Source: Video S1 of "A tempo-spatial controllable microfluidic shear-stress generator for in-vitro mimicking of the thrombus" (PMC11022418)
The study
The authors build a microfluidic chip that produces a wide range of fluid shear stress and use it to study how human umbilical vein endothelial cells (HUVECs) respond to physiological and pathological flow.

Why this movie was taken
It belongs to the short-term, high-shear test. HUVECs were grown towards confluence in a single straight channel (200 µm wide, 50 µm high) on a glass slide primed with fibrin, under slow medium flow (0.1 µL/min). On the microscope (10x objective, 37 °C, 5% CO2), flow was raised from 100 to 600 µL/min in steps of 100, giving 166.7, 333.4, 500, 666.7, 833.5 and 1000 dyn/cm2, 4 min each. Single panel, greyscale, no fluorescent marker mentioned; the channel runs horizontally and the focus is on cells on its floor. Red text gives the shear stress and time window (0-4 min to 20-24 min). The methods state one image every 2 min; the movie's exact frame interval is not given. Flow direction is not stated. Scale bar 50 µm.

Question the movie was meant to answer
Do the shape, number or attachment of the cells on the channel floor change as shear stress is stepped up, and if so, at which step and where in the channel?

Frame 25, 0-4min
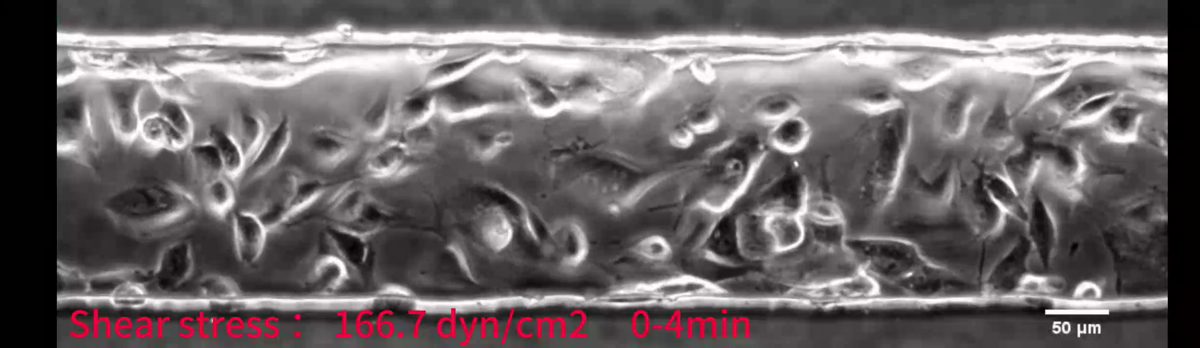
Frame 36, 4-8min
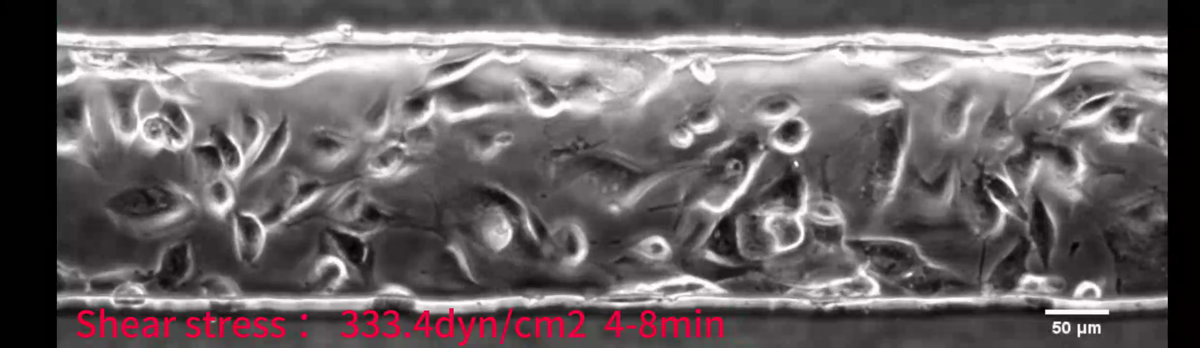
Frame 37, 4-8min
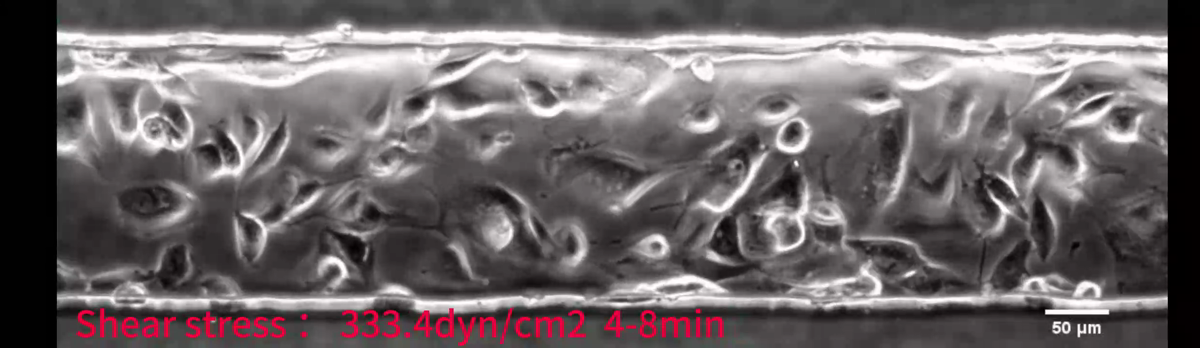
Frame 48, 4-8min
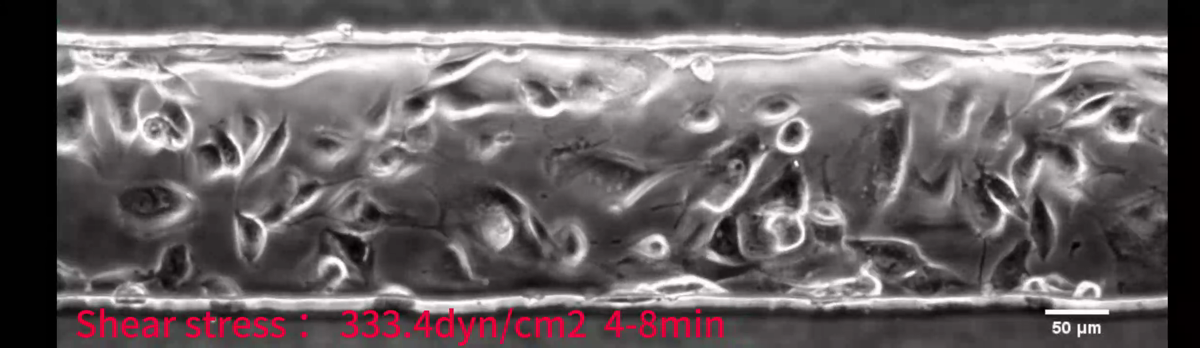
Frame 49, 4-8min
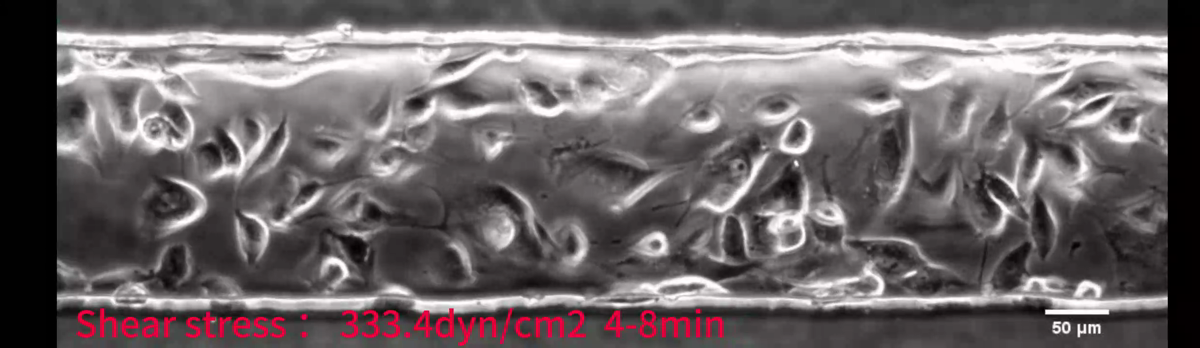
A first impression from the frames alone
A narrow haloed body swells into a smooth globe, lasts through several exposures, then vanishes and uncovers an intact flat nucleated cell. Frames show a narrow bright body (frames 1-24) turning into a broader, smooth, pale globe by frame 25. It stays in place to frame 60. At frame 61 it is gone and a flat, granular cell with a clear nucleus and nucleolus occupies the site. Known: strongly stressed cells can form large blebs, and cells can sit on other cells through weak contacts. Inference: this is either a second cell swelling before release or a giant bleb of the flat cell that collapsed or was sheared off. If it is a bleb, the flow may strip membrane from a living cell that stays attached, which counting attached cells would miss.

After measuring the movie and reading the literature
Bright body vanishes, flat cell beneath stays
In one place in one movie, a bright rounded body over the nucleus of a flat endothelial cell turns paler when strong flow begins and is gone minutes later while the flat cell stays; it may be a loose second cell washed away, but unlabelled images cannot prove what it was.

The decisive tests cannot be run: there is no nuclear or membrane label, no z-stack, and the loss falls between two exposures about two minutes apart. This is one event, in one movie, and 1 of 8 bright objects found automatically.

Seen: before strong flow, a bright body of about 32 x 21 um lies over a flat endothelial cell. It changes once, is later absent, and a flat cell with nucleus and nucleolus is visible there. Drift is below one pixel and wall sharpness is steady when the body changes.

Two corrections. The movie holds 14 exposures shown 12 times each, so persistence from frame 25 to 60 means three exposures. Labels are not aligned with exposures. Patches shift downstream together first between exposures 1 and 2 (93% against 7%), probably the start of fast flow. Fig. 7A, matched by eye, shows the globe at 4 min and the flat cell at 8 min, so the loss probably came under 333.4 dyn/cm2 although the movie prints 500. Second, swelling is not established: area changes by +8%, -5% or -18% with threshold. The body became paler, lost its sharp upstream edge and moved downstream by 4-5 um.

Inferred: a loosely held second cell, displaced and then washed off, about 50%. The flat cell's rim and tail hardly change across the loss (NCC 0.88 and 0.96), and one further site, by eye, looks like a nucleated cell lost from above another.

Evidence against: three other bright objects vanished with no nucleated cell beneath. The granules beside the body match poorly across the loss (NCC 0.59). No second nucleus is resolved. A dark spot in the body keeps its distance from the flat cell's rim and ends on the exposed nucleolus, though the match depends on filter scale. Either the body was transparent or it belonged to the flat cell, as a tall dome that flattened (25%) or a bleb that was shed (15%). Membrane stripping, rupture and viability are untested.

The source reports only falling cell numbers and shows both states in Fig. 7A without comment; its supplement lists no detachment figure. The nearest known result, PMC12910434, finds that shear selectively removes tall, poorly spread HUVEC. What remains is one unlabelled example at much higher stress, and a practical warning that the movie's labels should not be used to assign an event to a shear step.

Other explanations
1. The flat cell's own tall perinuclear dome flattened under flow; about 25%. For: spot tracks the nucleolus; bright-tall, paler-wider, flat is a coherent order; granule pattern changes at the loss (NCC 0.59). Against: three stable exposures then loss in one gap; discrete sharp edge; rim and tail almost unmoved. PMC12910434 attributes apparent nuclear flattening to loss of tall cells rather than compression of single nuclei, but at 1 dyn/cm2.
2. Giant bleb of the flat cell, shed or collapsed; about 15%. For: smooth, pale, centred near the nucleus, no visible second nucleus. Against: over 20 um wide and 500 um2, present before fast flow, internal structure and pointed tip in e0-e1; no neck or tether seen. No membrane label.
3. Rounded mitotic cell released; about 6%. For: the source says dividing cells are flushed away in long-term flow. Against: no plate or division seen; an interphase-like nucleus is at the same place.
4. Focus or video artefact; about 4%. Against: wall sharpness and drift. Frame holding does exaggerate the persistence.

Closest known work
Nearest: PMC12910434 (passages opened). HUVEC monolayers under shear become smoother because less-spread, tall cells detach selectively. Same: a tall body is lost and a flat cell stays. Differs: about 1 dyn/cm2, confocal of fixed cells, no time-lapse of one cell over another. Left as new: a single time-lapse example at hundreds of dyn/cm2 in which the body lies over another cell's nucleus, identity untested.
PMC11022418 (source, opened): general detachment in the same experiment; shows this site in Fig. 7A but does not describe it.
PMC7867347 (passages opened): nonadherent, dying HUVEC can distort adhesion assays; no high-shear release.
PMC6857480 (passages opened): review of shear de-adhesion; no bleb stripping in the passages returned.
PMC7339229 (passages opened): drug-induced endothelial blebbing; no removal by flow in the passages returned.
PMC9510576 (abstract opening only): endothelial microparticles under shear; not giant blebs.

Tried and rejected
Focus and drift: rejected. Literal swelling: sign depends on threshold. First midline width test merged the body with the neighbouring rim (limit 529) and was discarded. Generality: only 1 of 8 automatically found objects shows the sequence. Bright oval at (825,212), lost beside a retained dark cell: the dark cell was already visible, so it is not counted as uncovering. Spot test repeated at four scales: agrees in e3 at 2-3 px, but not at 4 px, and in e4 other scales pick points elsewhere. Similar bright cell in static Video S2: a slow change over hours, not this event. Refractile clumps there persist for hours and uncover nothing. Literature searches for bleb shearing or stacked-cell release found no direct match; limited to open papers.

